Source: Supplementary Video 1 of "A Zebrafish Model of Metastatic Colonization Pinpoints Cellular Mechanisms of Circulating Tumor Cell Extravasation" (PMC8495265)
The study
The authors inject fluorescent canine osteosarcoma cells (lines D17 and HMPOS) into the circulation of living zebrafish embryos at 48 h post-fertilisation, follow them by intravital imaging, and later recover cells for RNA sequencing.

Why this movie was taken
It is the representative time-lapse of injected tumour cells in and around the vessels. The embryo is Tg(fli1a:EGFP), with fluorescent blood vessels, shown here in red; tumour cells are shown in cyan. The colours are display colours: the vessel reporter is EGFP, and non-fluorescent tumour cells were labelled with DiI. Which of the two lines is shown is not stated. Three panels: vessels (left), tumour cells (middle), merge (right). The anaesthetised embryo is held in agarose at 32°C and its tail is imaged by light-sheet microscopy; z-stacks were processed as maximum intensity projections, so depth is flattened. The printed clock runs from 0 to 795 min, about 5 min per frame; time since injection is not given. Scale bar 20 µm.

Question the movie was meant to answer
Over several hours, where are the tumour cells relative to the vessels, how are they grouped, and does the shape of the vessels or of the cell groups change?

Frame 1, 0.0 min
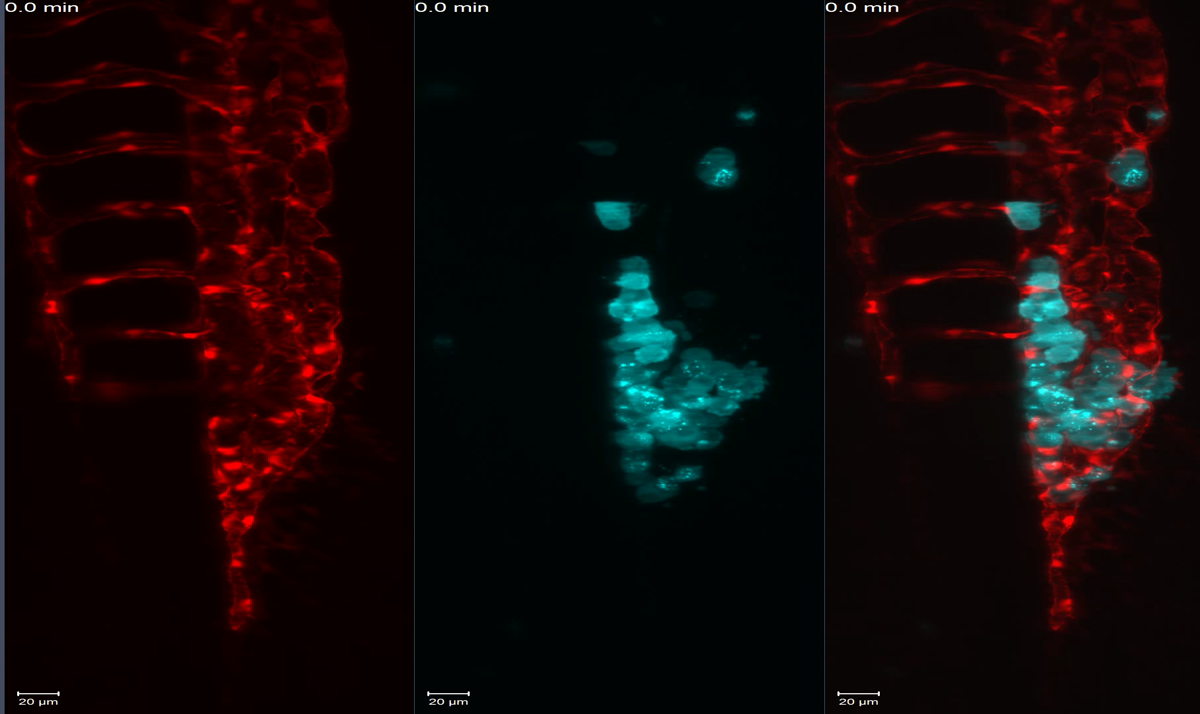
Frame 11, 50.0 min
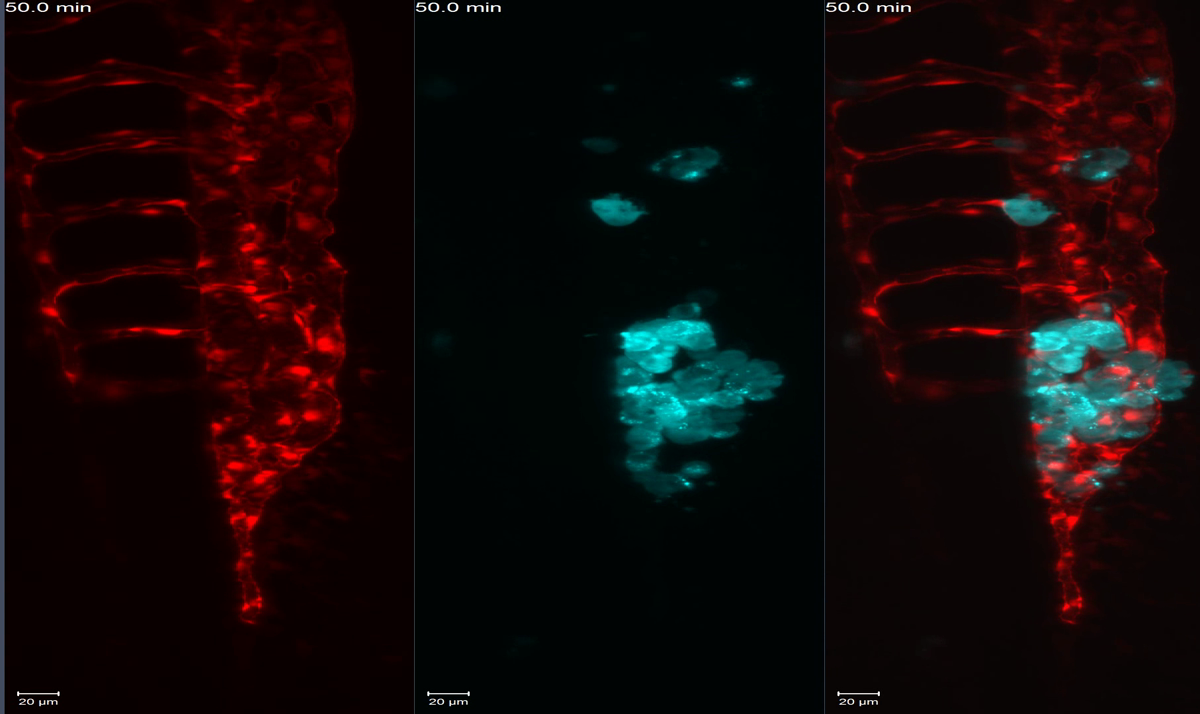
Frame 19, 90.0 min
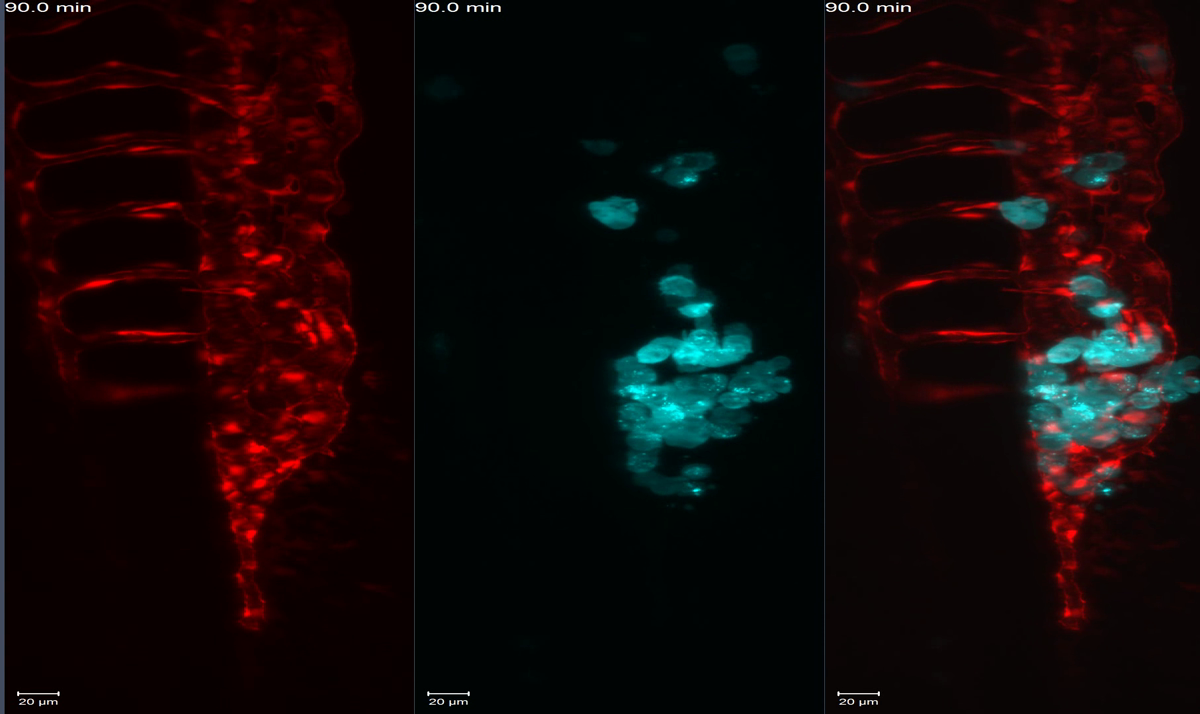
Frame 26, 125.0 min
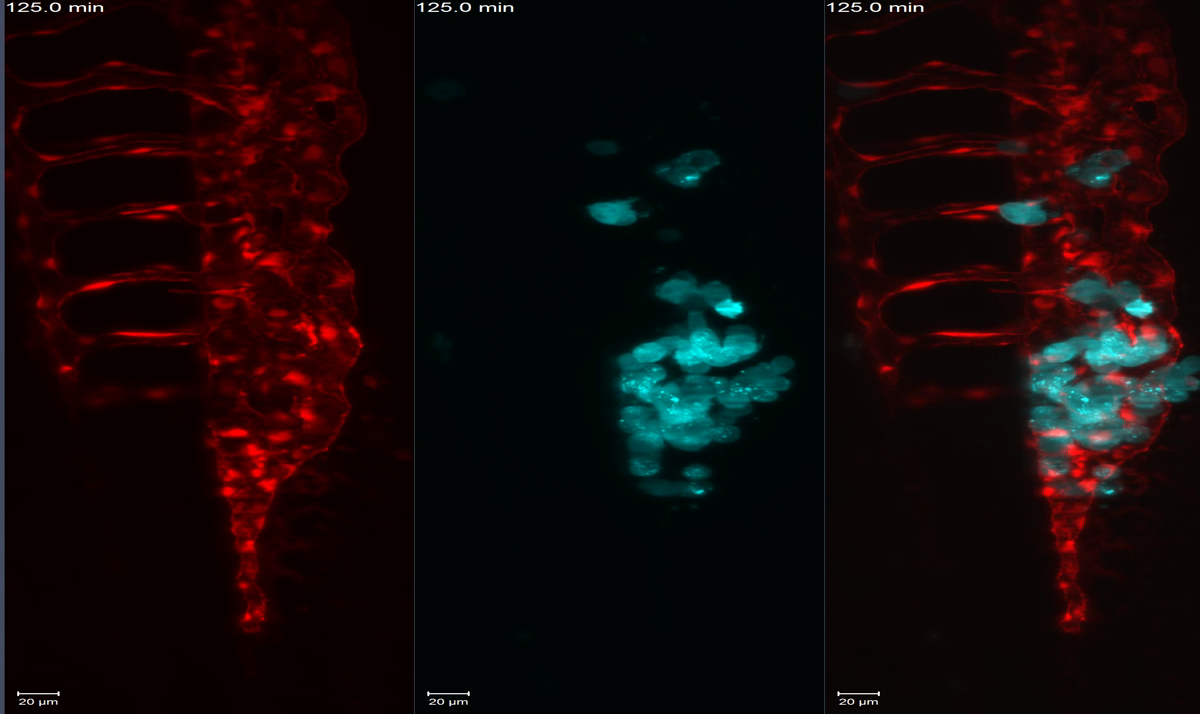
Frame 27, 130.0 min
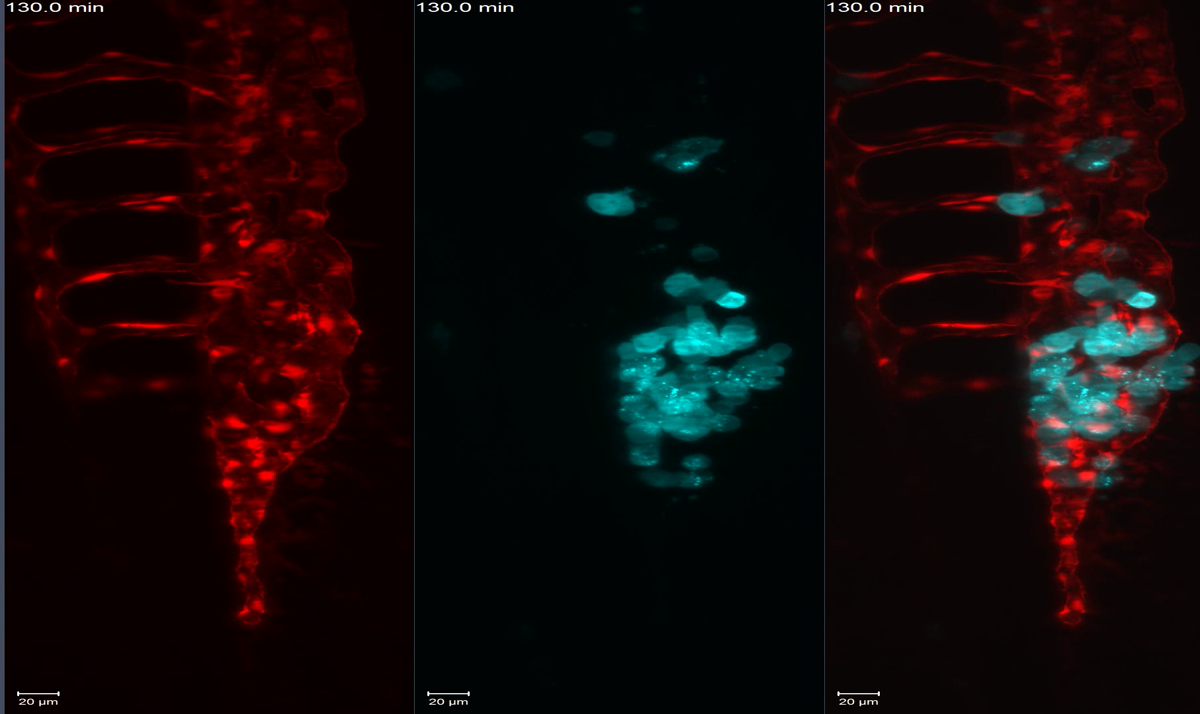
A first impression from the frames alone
Cells outside the vessel outline gain ground in two phases: fast early spread, then hours of probing with a stalled reach. Frames: the area past the edge roughly doubles in the first 50 min, while the upstream arterial plug is shortening and collapsing. Bodies then barely advance, although processes extend, blunt and re-extend. Reach is about 26 µm at 335 min, about 30 µm at 355-395 min and about 26 µm at 795 min. Inference: early exit may be partly passive, pushed by pressure from the plug, with active protrusion only later. The stalled reach may reflect a tether at the vessel margin or resistance from fin-fold matrix. The initial breach precedes the movie.

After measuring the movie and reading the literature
Escaped tumour cells pause, then advance again
A small group of tumour cells already outside a fish embryo's tail vessel spreads for about an hour, makes no clear headway for about five hours while growing thin processes, and then moves outward again, which drift of the tail and the picture edge had hidden.

What cannot be tested comes first: the movie is one projection of one embryo with one breach site; there is no depth, perturbation or companion movie. Causes are therefore inferred.

A few canine osteosarcoma cells lie beyond the ventral vessel outline from the first frame. The first reader saw them spread fast, then probe for hours with a stalled reach, and suggested plug pressure followed by a tether or matrix brake.

The early spread is there, in 24 of 24 combinations of six body definitions and four tissue references, but only by 1.0-7.1 µm. Area past the edge rises 1.4-1.6-fold on medians and 1.7-1.9-fold on single frames. Part of it is the tail bending outward by 5-6 µm.

The pause is also there, for a time: between 50 and 350 min only 4 of 24 combinations move outward, and area dips 13%. It does not last. From 350 to 795 min all 24 combinations show net advance, 3-11 µm, and area past the edge grows by a third. Two neighbouring tumour cells that bracket the site drift back with the tail about 11 µm more than the front does. Evidence against: after 600 min only 18 of 24 combinations still gain, the intersegmental reference mostly not, and the strictest body mask gains only late. The advance is therefore net, not steady.

Two things made it look like a standstill: reach read while the tail drifts dorsally, and a process that runs into the panel border at 350-410 min, exactly where the 30 µm peak was quoted. That peak is a floor. The process tips may plateau after about nine hours; this is not settled.

The pressure reading is weak: plug length and area share a trend, but not their frame-to-frame changes (rho -0.07), and the abrupt plug collapse has no matching step in area. A slow early push is not excluded. Nothing measured identifies a tether or matrix.

Best reading: the exposed cells round out, hold, polarise into two spindles with extending and retracting processes, and then move on. That they do so actively is inferred from shape.

The paper's Figure 1B shows these cells at three times without marking or measuring them, and its Discussion concedes that its images cannot confirm angiopellosis in detail. Invasion-type and mixed exit from zebrafish tail emboli was filmed in HeLa cells in 2014 (PMC4277486). What is left is a corrected time course of a known behaviour.

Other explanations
1) Plug pressure drives the early exit (first reader). FOR: column shortening and area trend together (levels rho -0.86). AGAINST: two monotonic trends correlate anyway; frame-to-frame changes do not (rho -0.07, p=0.73), lags -5 to +5 have no clear peak (largest r 0.44 at +4); the largest step, 89 to 56 px between frames 10 and 11, has no matching area step (1076 to 1128), and 74% of the 0-90 min gain came before it. A slow push begun before the movie is not excluded; about 20%.
2) Early gain is mainly tail bending or settling. FOR: edge and tail tip move outward 5-6 µm in frames 1-17; only 1.0-2.7 µm remains against fin fold. AGAINST: area and intensity past the local edge still rise 1.4-1.9x. About 30%.
3) Tether or matrix resistance. The 50-350 min pause is real, so a temporary hold is possible, but nothing here identifies a tether or matrix, and it does not last to the end. About 20% for a temporary hold, 10% for lasting arrest of the bodies.
4) Late gain is vessel retreat or roll, not cell movement. AGAINST: vessel edge and lower fin-fold window drift together within about 2 µm. FOR: references disagree after 600 min; no depth. About 20%.
5) Cells still under thin endothelium. No continuous red wall at high gain; not excluded in a projection. About 10%.

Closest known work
Nearest: PMC4277486 (PeerJ 2014, opened): HeLa emboli in zebrafish tail vessels filmed over 11 h; of 17 exits, 5 by active tumour-cell invasion, 9 by endothelial covering, 3 mixed; summed extravasated area measured. Same: embolus, tail vessel, active-looking exit beside covering. Left as new: only a per-frame, drift-corrected time course (spread, pause, renewed advance) in canine osteosarcoma cells, one site.
PMC8222393 (Sci Rep 2021, passages opened): flow- and VEGFR-dependent endothelial remodelling around arrested cells in the caudal plexus; extravasated cells stay close to endothelium. Differs: scored at fixed times, endothelium-driven.
PMC10561694 (J Cell Sci 2023, abstract and introduction passages): clots promote exit; no plug-pressure timing in what was read.
PMC8786978 (search abstract only): model of protrusion-retraction cycles.
Stoletov 2010 and the first angiopellosis papers did not come up in the searches and were not read.

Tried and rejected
My first claim, that the bodies 'never stall', was rejected by segment scoring: 4 of 24 outward in 50-350 min. Largest-component vessel mask failed at frames 19, 43 and 55, replaced by a size-filtered per-row edge. Edge threshold 80 unstable. Dorsal-edge detector failed at frames 37 and 49. First ISV window hit the image border at -30 px and was moved. The automatic tip threshold flagged no clipped frame; ridge contrast in the last columns did. Chord is disturbed near frames 43-60, so dip depth is uncertain. Lag test of plug against area: no clear peak. Merge panel not used for reach: it ends at x=1200, narrower than the tumour panel.

